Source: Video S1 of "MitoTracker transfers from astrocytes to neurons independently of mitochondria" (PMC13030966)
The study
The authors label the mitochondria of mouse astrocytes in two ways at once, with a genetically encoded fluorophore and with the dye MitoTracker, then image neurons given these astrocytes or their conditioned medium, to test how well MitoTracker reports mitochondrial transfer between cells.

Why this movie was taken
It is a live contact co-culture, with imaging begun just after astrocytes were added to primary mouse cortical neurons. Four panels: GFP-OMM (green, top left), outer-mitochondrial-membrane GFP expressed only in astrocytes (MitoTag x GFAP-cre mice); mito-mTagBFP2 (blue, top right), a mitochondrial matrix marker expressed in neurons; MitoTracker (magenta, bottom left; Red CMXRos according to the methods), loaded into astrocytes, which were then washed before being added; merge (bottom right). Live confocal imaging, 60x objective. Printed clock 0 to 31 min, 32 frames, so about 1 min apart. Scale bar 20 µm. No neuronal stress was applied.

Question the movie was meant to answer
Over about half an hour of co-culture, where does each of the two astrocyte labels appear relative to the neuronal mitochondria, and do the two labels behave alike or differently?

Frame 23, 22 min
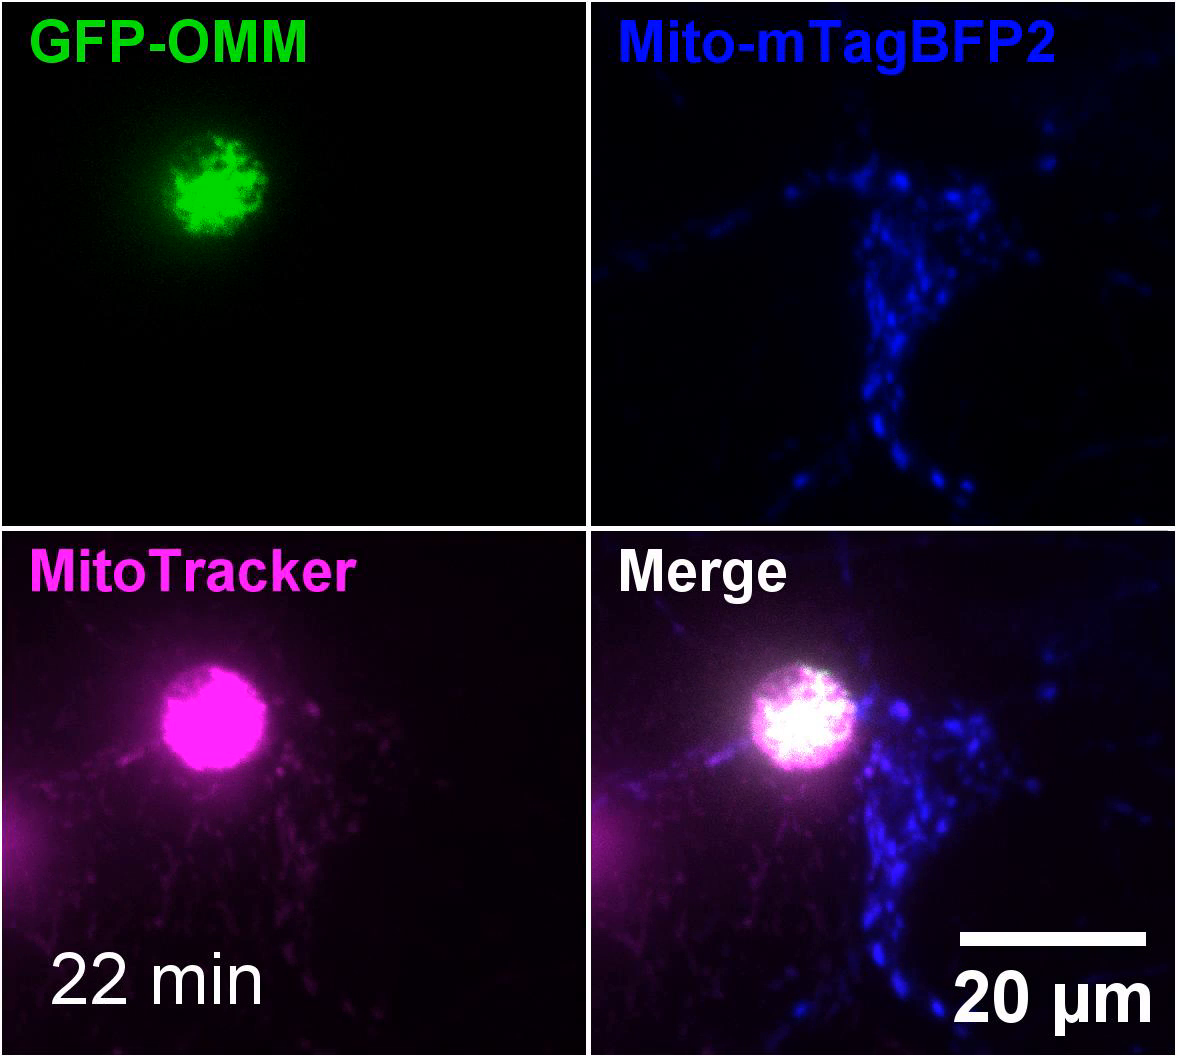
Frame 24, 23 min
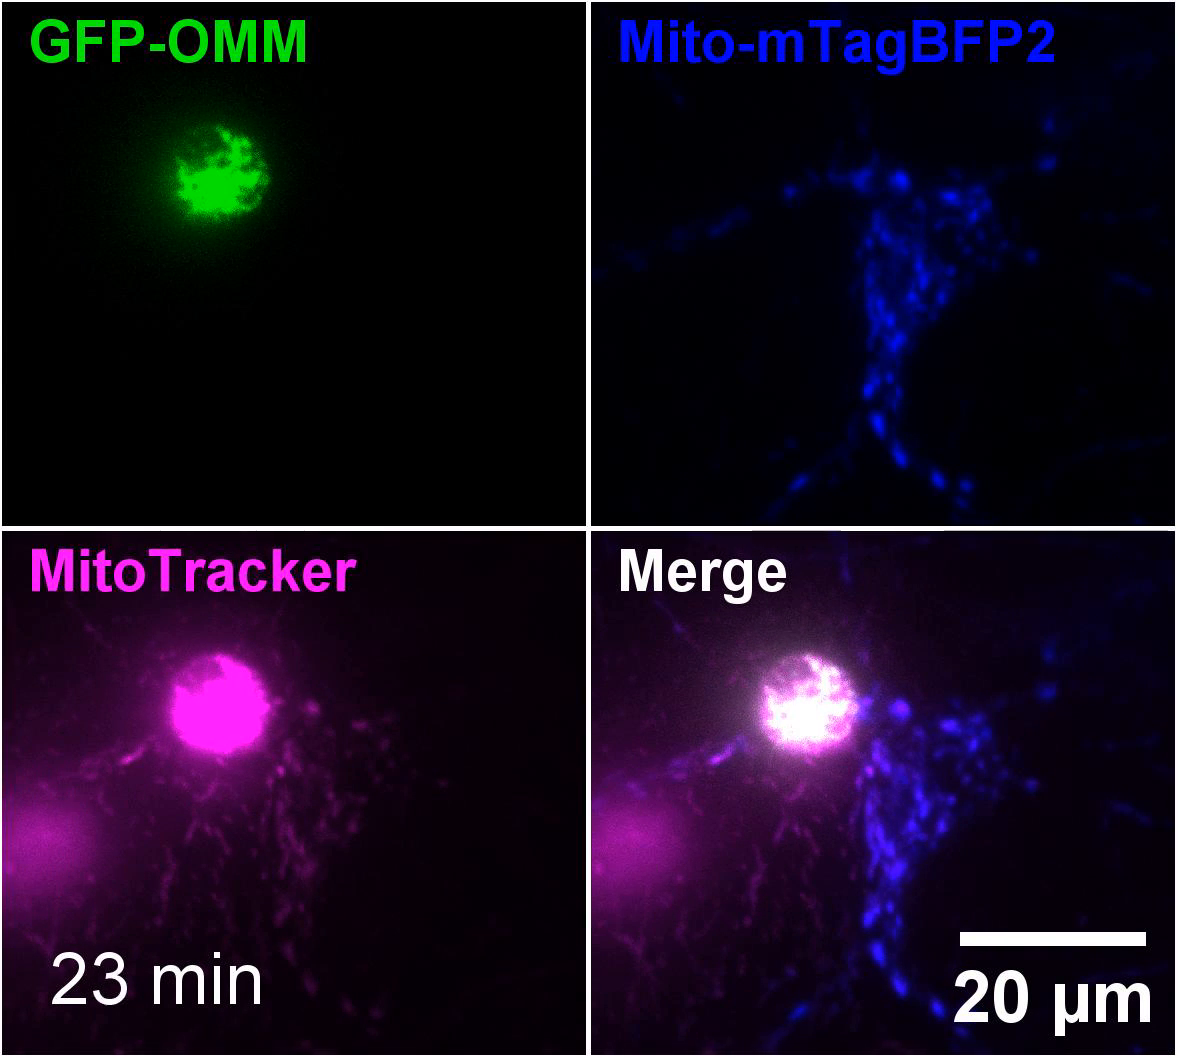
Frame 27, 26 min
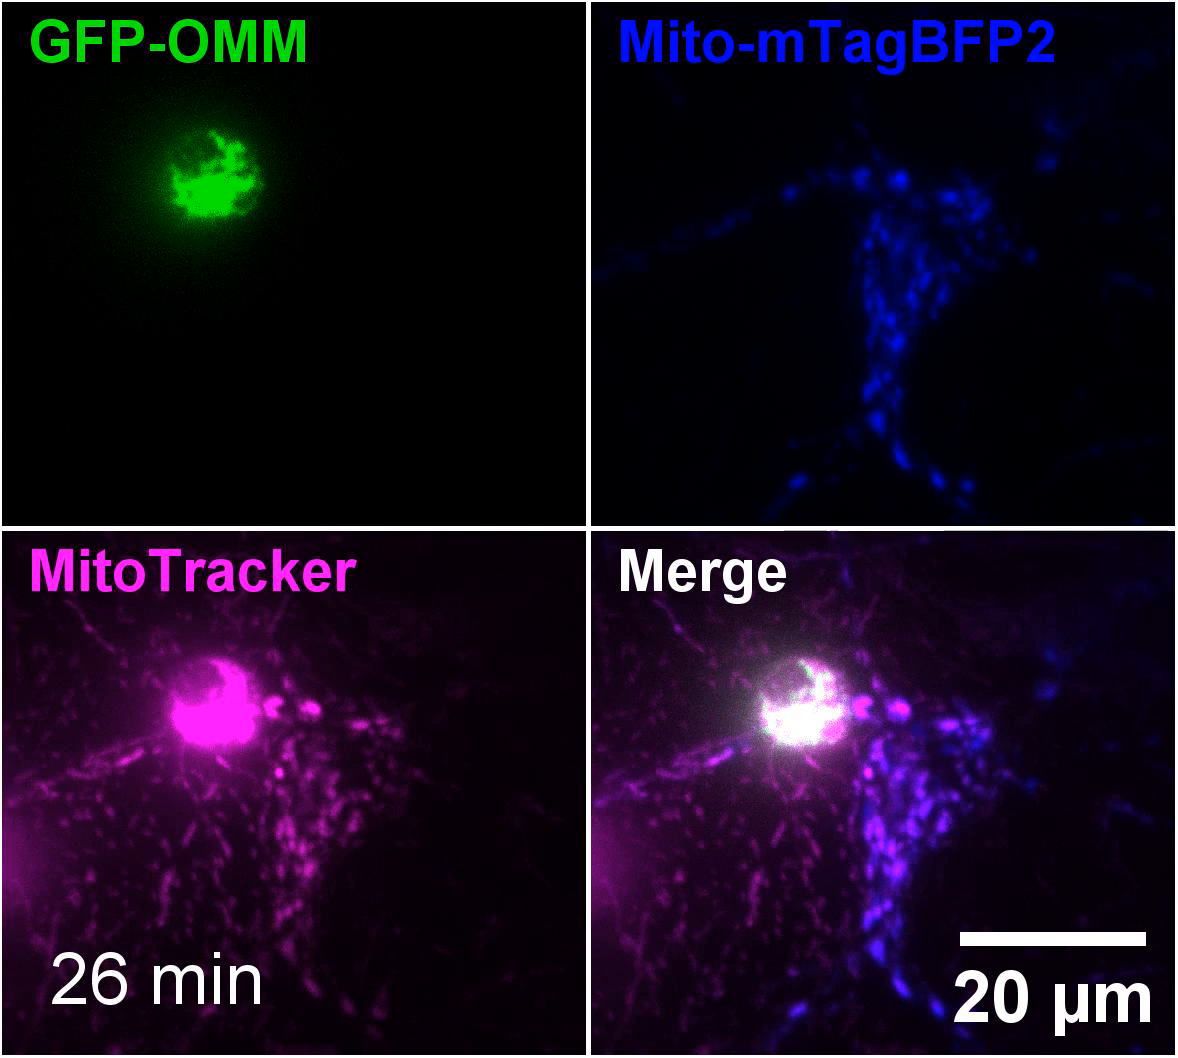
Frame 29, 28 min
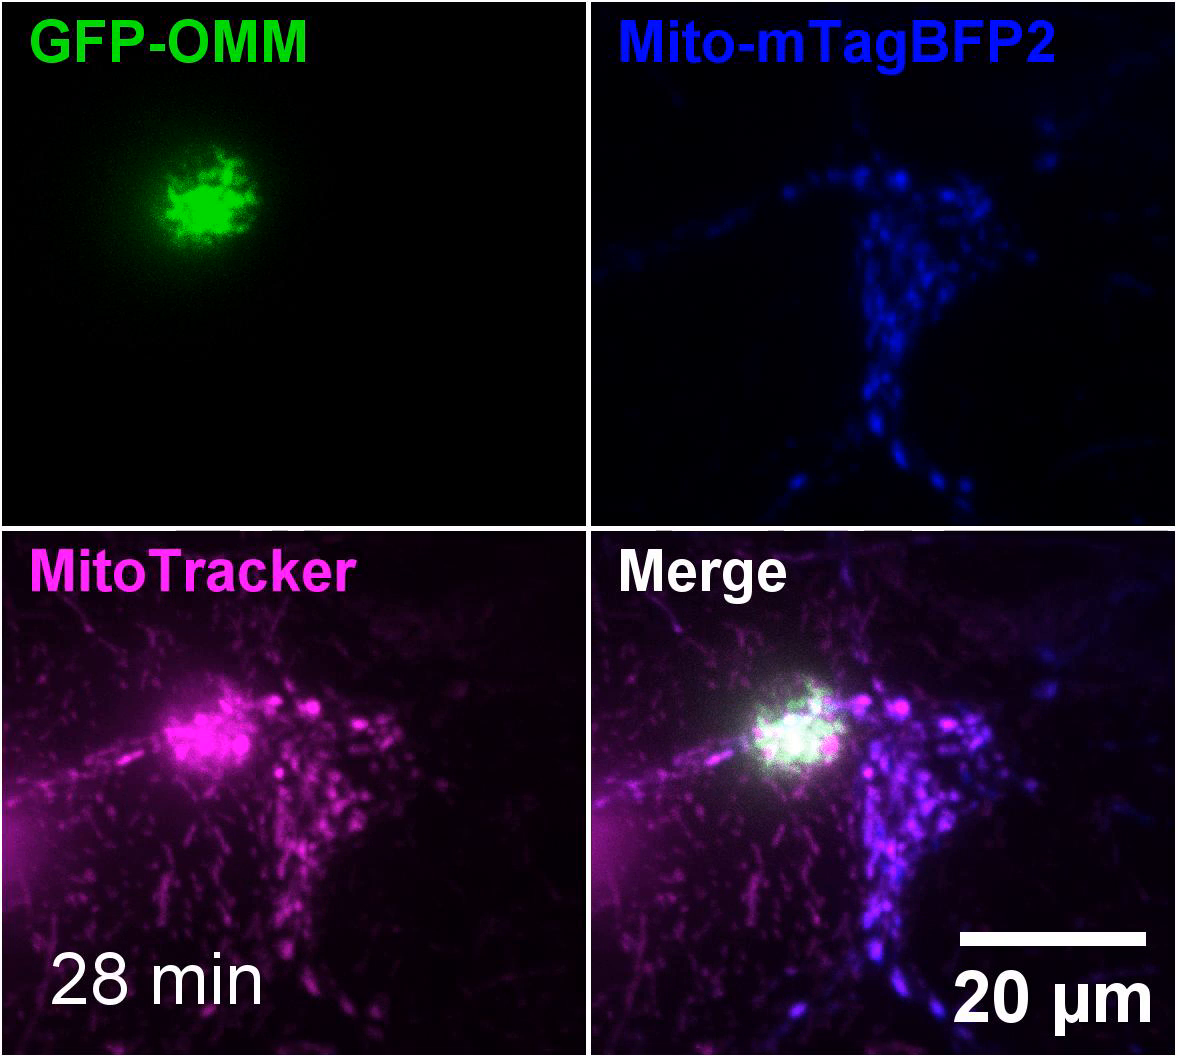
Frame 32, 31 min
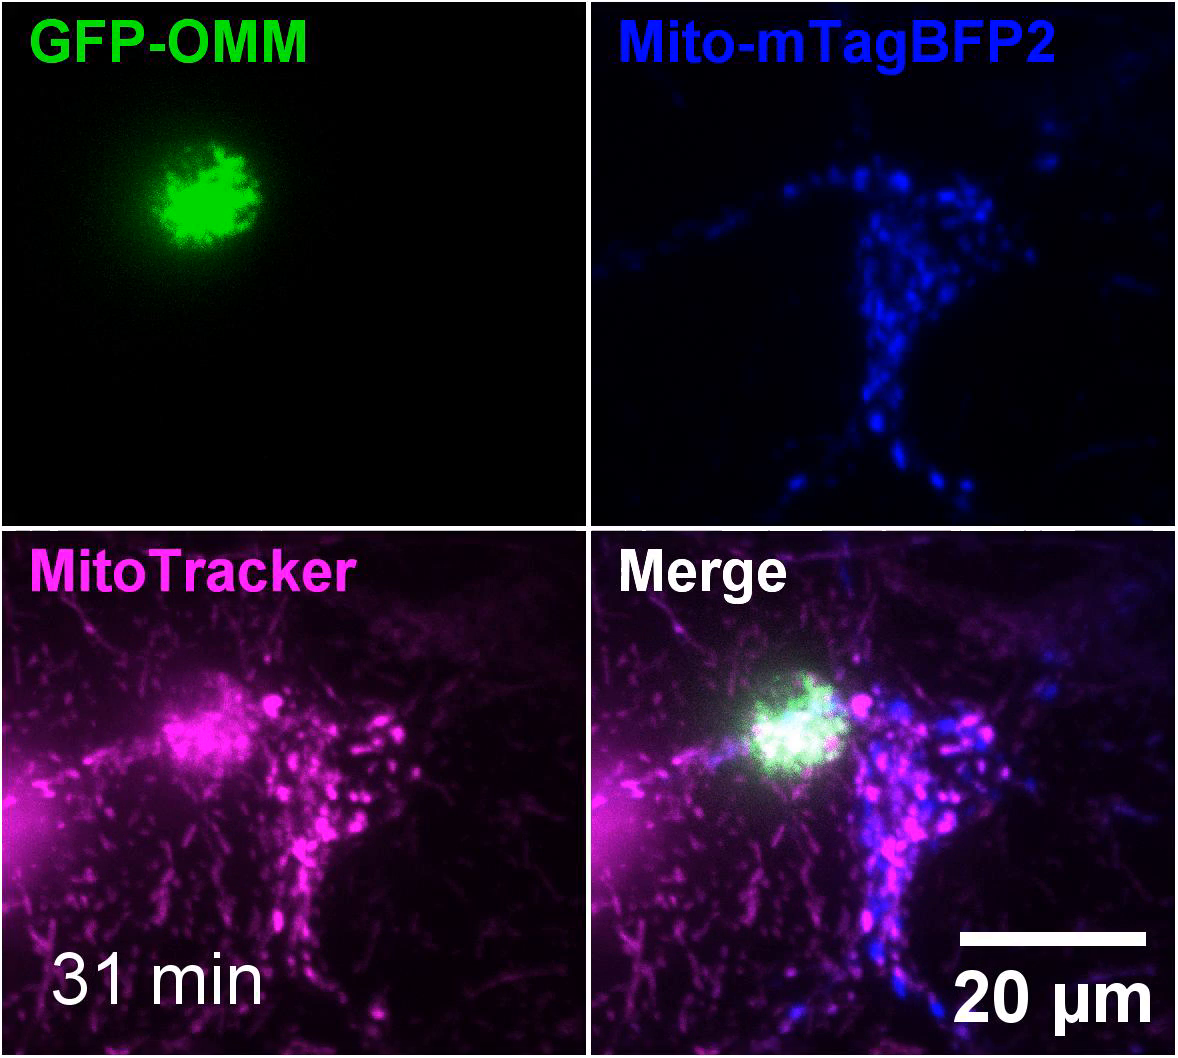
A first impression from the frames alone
Neighbouring mitochondria in one neuron diverge: some lose MitoTracker within a minute or two while others keep or gain it. Seen: from 28 to 30 min about a third of the organelles followed in the notes lose more than 30% of their dye while mTagBFP2 mostly persists. One falls from saturation to about a third. Focus drift or uniform bleaching should not split neighbours this way. Inference: single mitochondria may depolarise or flicker, and released dye may be recaptured by polarised neighbours. This follows closely on the visible donor loss, so accumulated light or dye load might push mitochondria in both cells past a threshold. Transferred dye may thus act as an unplanned potential sensor, or a photosensitiser, in the recipient.

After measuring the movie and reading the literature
Neighbouring neuronal mitochondria abruptly lose borrowed dye
In one neuron that had picked up dye from an added astrocyte, about a third of the mitochondria followed suddenly lost much of it within a minute or two while their neighbours kept filling, possibly because imaging light acting on the dye made single mitochondria lose their electrical charge.

The neuron in this movie starts without dye. An added astrocyte supplies MitoTracker, and from about 22 min the neuron's own mitochondria, marked by matrix mTagBFP2, fill with it. The first reader saw that late in the movie these mitochondria stop behaving alike. That is correct, for this one neuron.

Two large mitochondria lie side by side at the top of the soma. Between 28 and 30 min the right one falls from 225 to 41 grey levels while the left rises from 208 to 220; the blue matrix marker stays in both. Others follow: 201 to 35, 124 to 21, 200 to 66. Of 26 organelles tracked on their blue image, 10 had lost over 30% of their dye by frame 31 and 13 had gained over 20%. By the last frame 13 of 31 stood below 60% of their own peak; for the blue marker, 0 of 31. Drift is 0.1 pixel or less. Bleaching, focus and display scaling do not explain the split.

The cause is untested. There is no potential probe, low-light arm or dye-free arm. Release of dye by single mitochondria, through depolarisation or a small-solute leak, is the likely event, since a matrix protein stays behind. Light acting on the dye is the leading trigger: CMXRos is a known photosensitiser, illuminated TMRM behaves similarly, many stacks were taken, losses are commoner late (24/202 peak-steps against 5/163), and the donor astrocyte fades to a few bright spots while its GFP persists.

Several measurements went against the fuller proposal. Losers are not more heavily loaded. Matched for dye, the late rise is not significant, though the brightest class leans that way (14/93 against 0/22, p=0.068), and neuropil mitochondria under the same light do not differ convincingly at matched dye. Neighbours do not recapture released dye measurably: those near a loser gain x1.16, those far away x1.14. Losers are not clustered, and apparent flickers look like motion. A few losses come early. Spontaneous or stress-driven depolarisation therefore remains a serious rival.

The other movie lacks a mitochondrial marker, so the finding could not be repeated. The paper does not mention it: its figures show stills, a 12-minute series, or whole-soma dye. The nearest known work is photosensitisation in directly loaded cells. What is left as new is abrupt loss of dye that had come from another cell, by single mitochondria of one recipient neuron; it is a practical caveat, since a mitochondrion without dye late in such an assay may have held it earlier.

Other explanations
1. Depolarisation without dye photosensitisation (spontaneous, calcium, 405 nm light, stress from the added cells): about 30%. For: single-mitochondrion fluctuations in cultured neurons at low TMRM; a few early losses; no load dependence. Against: rise late, donor fading at the same time. Not excluded.
2. Motion, focus, or a dye-bearing object over the organelle: about 9% as the main cause. Against: mTagBFP2 stays in place at 33 well-tracked organelles, no drift, stacks about 7 um deep. For: explains some soma cases and the apparent recoveries. The donor fading could also be partly movement of that cell, as its shape changes.
3. Self-quenching at high load: about 4%. Against: the drop is a step and brighter neighbours (to 230) do not drop.
4. Plain bleaching: about 1%. Against: 13/26 brighten while 10/26 fall.
5. Compression or display: about 1%. Frame 32 brightens all channels, which cannot create losses; losses stand in frames 30-31.

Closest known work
Nearest: PMC6009383 (opened; only the abstract available): CMXRos plus laser makes mitochondria lose potential, non-irradiated ones in the same cell included. Same dye; differs in direct loading and deliberate irradiation.
PMC4244163 (opened): light on TMRM-loaded myotubes gives local depolarisations, with dye apparently taken up by adjacent domains; reduced by CsA. Same mosaic; differs in dye, cell and reversibility, and no recapture was detected here.
PMC3587568 (opened): single-mitochondrion TMRM fluctuations in cultured hippocampal neurons. Same cell class, direct loading.
PMC11853634 (opened): red dyes including CMXRos cause a phototoxic, reversible mitochondrial shape change in fibroblasts.
PMC10917768 (opened, passages): MitoTracker Red transfers without mitochondria; no recipient dye loss in the passages found.
PMC13030966 (source): transfer only.
Left as new: abrupt, organelle-by-organelle loss of dye that arrived by transfer from another cell, in one neuron. Not found in 9 searches limited to titles and abstracts of open papers.

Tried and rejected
- Drift, misregistration, loss of BFP: rejected.
- Load threshold: not found.
- Late onset at matched dye: not significant in any of four bins.
- Recapture by nearby keepers: not found, x1.16 v x1.14, p=0.59. Neuron total only plateaus (78.8, 82.8, 81.6 in frames 29-31); local signal round the top loser falls.
- Distance from the astrocyte: p=0.61. Clustering: none, losers if anything spaced out (nearest neighbour 32.6 px v null 20.1-32.1).
- Neuropil at the same light: 6/140 v 24/202 overall, but at matched dye 2/88 v 3/29 (25-50), 4/39 v 3/34 (50-80) and 0/13 v 4/46 (80-120); no neuropil peak is above 120.
- Flicker: four candidate traces, jumpy, compatible with motion.
- Swelling: none over frames 22-31; frame 32 unreliable.
- mmc3: losses of dye spots are counted there too, but are uninterpretable.
- Peaks 0 and 1 of the first list were panel text and were removed.

